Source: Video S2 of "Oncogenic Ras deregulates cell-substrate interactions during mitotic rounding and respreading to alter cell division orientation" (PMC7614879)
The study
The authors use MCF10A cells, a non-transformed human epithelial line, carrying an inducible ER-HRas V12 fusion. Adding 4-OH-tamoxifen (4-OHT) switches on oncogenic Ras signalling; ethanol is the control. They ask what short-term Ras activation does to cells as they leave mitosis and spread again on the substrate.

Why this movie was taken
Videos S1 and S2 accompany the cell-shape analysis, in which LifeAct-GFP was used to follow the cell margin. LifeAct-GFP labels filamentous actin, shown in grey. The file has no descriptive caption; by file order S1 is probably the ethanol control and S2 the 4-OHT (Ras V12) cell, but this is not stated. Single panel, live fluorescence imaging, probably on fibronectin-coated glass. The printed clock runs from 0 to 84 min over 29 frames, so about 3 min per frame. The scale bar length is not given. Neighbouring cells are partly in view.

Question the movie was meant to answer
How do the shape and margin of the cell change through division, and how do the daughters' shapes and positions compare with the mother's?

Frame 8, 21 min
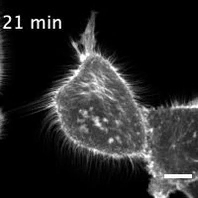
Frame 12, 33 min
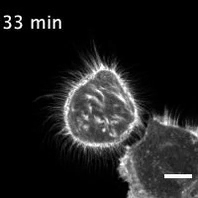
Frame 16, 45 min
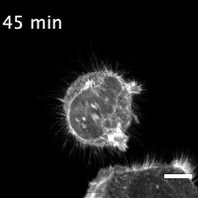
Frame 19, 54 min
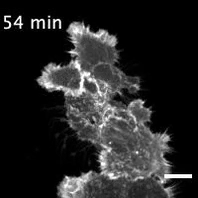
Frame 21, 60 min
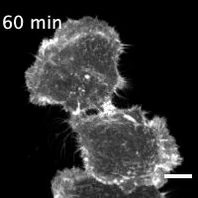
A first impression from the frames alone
The mother's ventral zone is divided into a small apical disc and a larger lower zone about 20 min before cleavage, and the division foreshadows the two daughters. Seen: by 30 min a small, smooth, actin-poor area at the apex is set off from the larger lower zone by a curved actin line. Both lie inside a bright inner outline that becomes notched between them at 39–45 min. A dark oval stays close to this apical position at 48, 51 and 54 min, when it lies in the upper daughter, while the larger zone becomes the rim-bounded body of the lower daughter at 51 min. The notes mention only a lobed central zone. Inference: the basal contact may be pre-partitioned, with a retained adhesion under the old fan providing a foothold for one daughter. This would be adhesion memory at the level of a ventral patch rather than retraction fibres. Alternatively, the disc may simply be the last-retracting corner seen in one optical section.

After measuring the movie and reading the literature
Cell corner patch probably does not predict daughters
In the one cell filmed, a smooth patch does appear at the rounding cell's last-retracting corner, but the line that sets it off fades before division and does not mark where the cell is later cut, so it is better read as a retracting corner than as an early partition into two daughters.

The tests that would settle this cannot be run: the film has no contact-sensitive imaging, adhesion marker, DNA label or z-stack, and shows one Ras cell. What follows is actin geometry.

As the cell rounds up, its broad leading fan shrinks to a pointed corner trailing thick fibres. At 30-33 min the corner holds a smooth patch cut off by a curved actin line. The first reader saw this correctly: only 0.3-1.3% of same-sized circles inside the mother are as smooth, and line contrast reaches 0.88.

The claim that this division persists and foreshadows the daughters does not hold. Line contrast is 0.21 by 36 min and 0.11 by 45 min, while the bright rim moves in over the site. A notch in the inner rim does persist, but it is already traceable at 24 min, so it most simply records where the old corner met the cell body. The line lay at y 89; the cell is later narrowest at y 96-102, and the contact zones part near y 108-110 by eye. Only 14-15% of the inner zone lay above the line, not a daughter's share. The zone's long axis and the later daughter axis differ by 63-73 degrees, though spreading contributes.

Some evidence goes against my reading. The dark oval at 48 min lies 96% inside the old patch area; random placement does as well in 3.5-22% of trials depending on the region allowed, and in 0-3% under a stricter test. The notch deepens and ends 9-15 px from the narrowest rows. Against that, only 1 of 6 dark patches at 48 min overlaps, and overlap weakens afterwards. A retained foothold is thus possible, about 20%.

In the one control cell (S1), an oblique ventral line at 26-46 degrees from vertical exists before division, yet the furrow, measurable in 3 of 6 frames, forms near y 90-92 and does not follow it. In that cell a ventral line did not predict the cut.

The paper prints this cell from 42 to 54 min in Figure S1A as maximum projections, so height and contact cannot be read. No passage read describes the disc. Adhesion under rounded mitotic cells, and reuse of fibre-anchoring sites on respreading, are already described.

I conclude: a last-retracting corner (about 72%, inferred); pre-partition of the mother is very unlikely (about 3%).

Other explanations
1. Retained adhesion patch giving the upper daughter a foothold, without pre-partition: about 20%, raised after the placement test. FOR: the overlap test; persistent notch; small attached areas under rounded mitotic cells are described. AGAINST: border lost from 36 min and bright rim over the site at 39-42 min; only 1 of 6 dark patches overlaps; no adhesion marker. A retracting corner could itself keep adhesion, so this overlaps with the best explanation.
2. True pre-partition into the two daughters: about 3%. FOR: the lobe is on the upper daughter's side, the rim arc of the larger zone continues into the lower daughter, and the 45-min notch is 9-15 px from the narrowest rows. AGAINST: the line and the cut are displaced, areas do not match, and the inner zone's long axis at 39-45 min (-40 degrees) differs by 63-73 degrees from the daughters' centroid axis at 57-63 min (+23 to +33). That axis includes spreading. The apex direction (-8) is closer, 31-41 degrees away.
3. Fold, overhang or projection effect: about 5%. Figure S1A is a maximum projection from 1-um steps, so the movie is probably not the single optical section the first reader assumed; features cannot be assigned a height.

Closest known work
Nearest: PMC10920918 (opened, passages): alpha-V-beta-5 adhesions remain in the small area still attached under rounded mitotic cells and under retraction fibres; fibre-anchoring ones become focal adhesions when daughters respread. Same: ventral adhesion memory. Differs: C2C12 cells, molecular markers. Left as new here: only that, in one Ras cell, an actin-smooth patch under the old fan coincides in place with a later dark oval in one daughter. It cites Lock 2018, which I did not open.
PMC7614879 (source, opened): same cell; memory by retraction fibres, weakened by Ras; no disc described.
PMC4910015 (opened, passages): edge retraction during rounding correlates with the spindle axis in HeLa. Differs: cortical cue, not a ventral patch.
PMC4949487 (opened, passages): mitotic focal adhesions control furrow shape and spindle tilt.
PMC7521479 (opened, passages): spindle movements in flat monopolar cells appear not to be influenced by local adhesive cues.
PMC10104879 (opened, passages): suggests reticular adhesions are established during rounding.

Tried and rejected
Watershed tracking of the disc jumped between basins. Threshold segmentation of the inner zone leaked in nearly every frame; radial edge tracing replaced it, failing only at the 36-min notch. The a check texture null and its cell areas at 24-33 min included the neighbour; a check replaces the texture test. My first view that the oval overlap was unsurprising from area alone was too strong: placement tests in checks went against it, and the foothold rival was raised. The a check placement test demanded a fit inside the shrunken 45-min zone and so is too strict; a check uses wider regions. S1 furrow row failed in 3 of 6 frames. Ten searches; absence there is weak evidence.

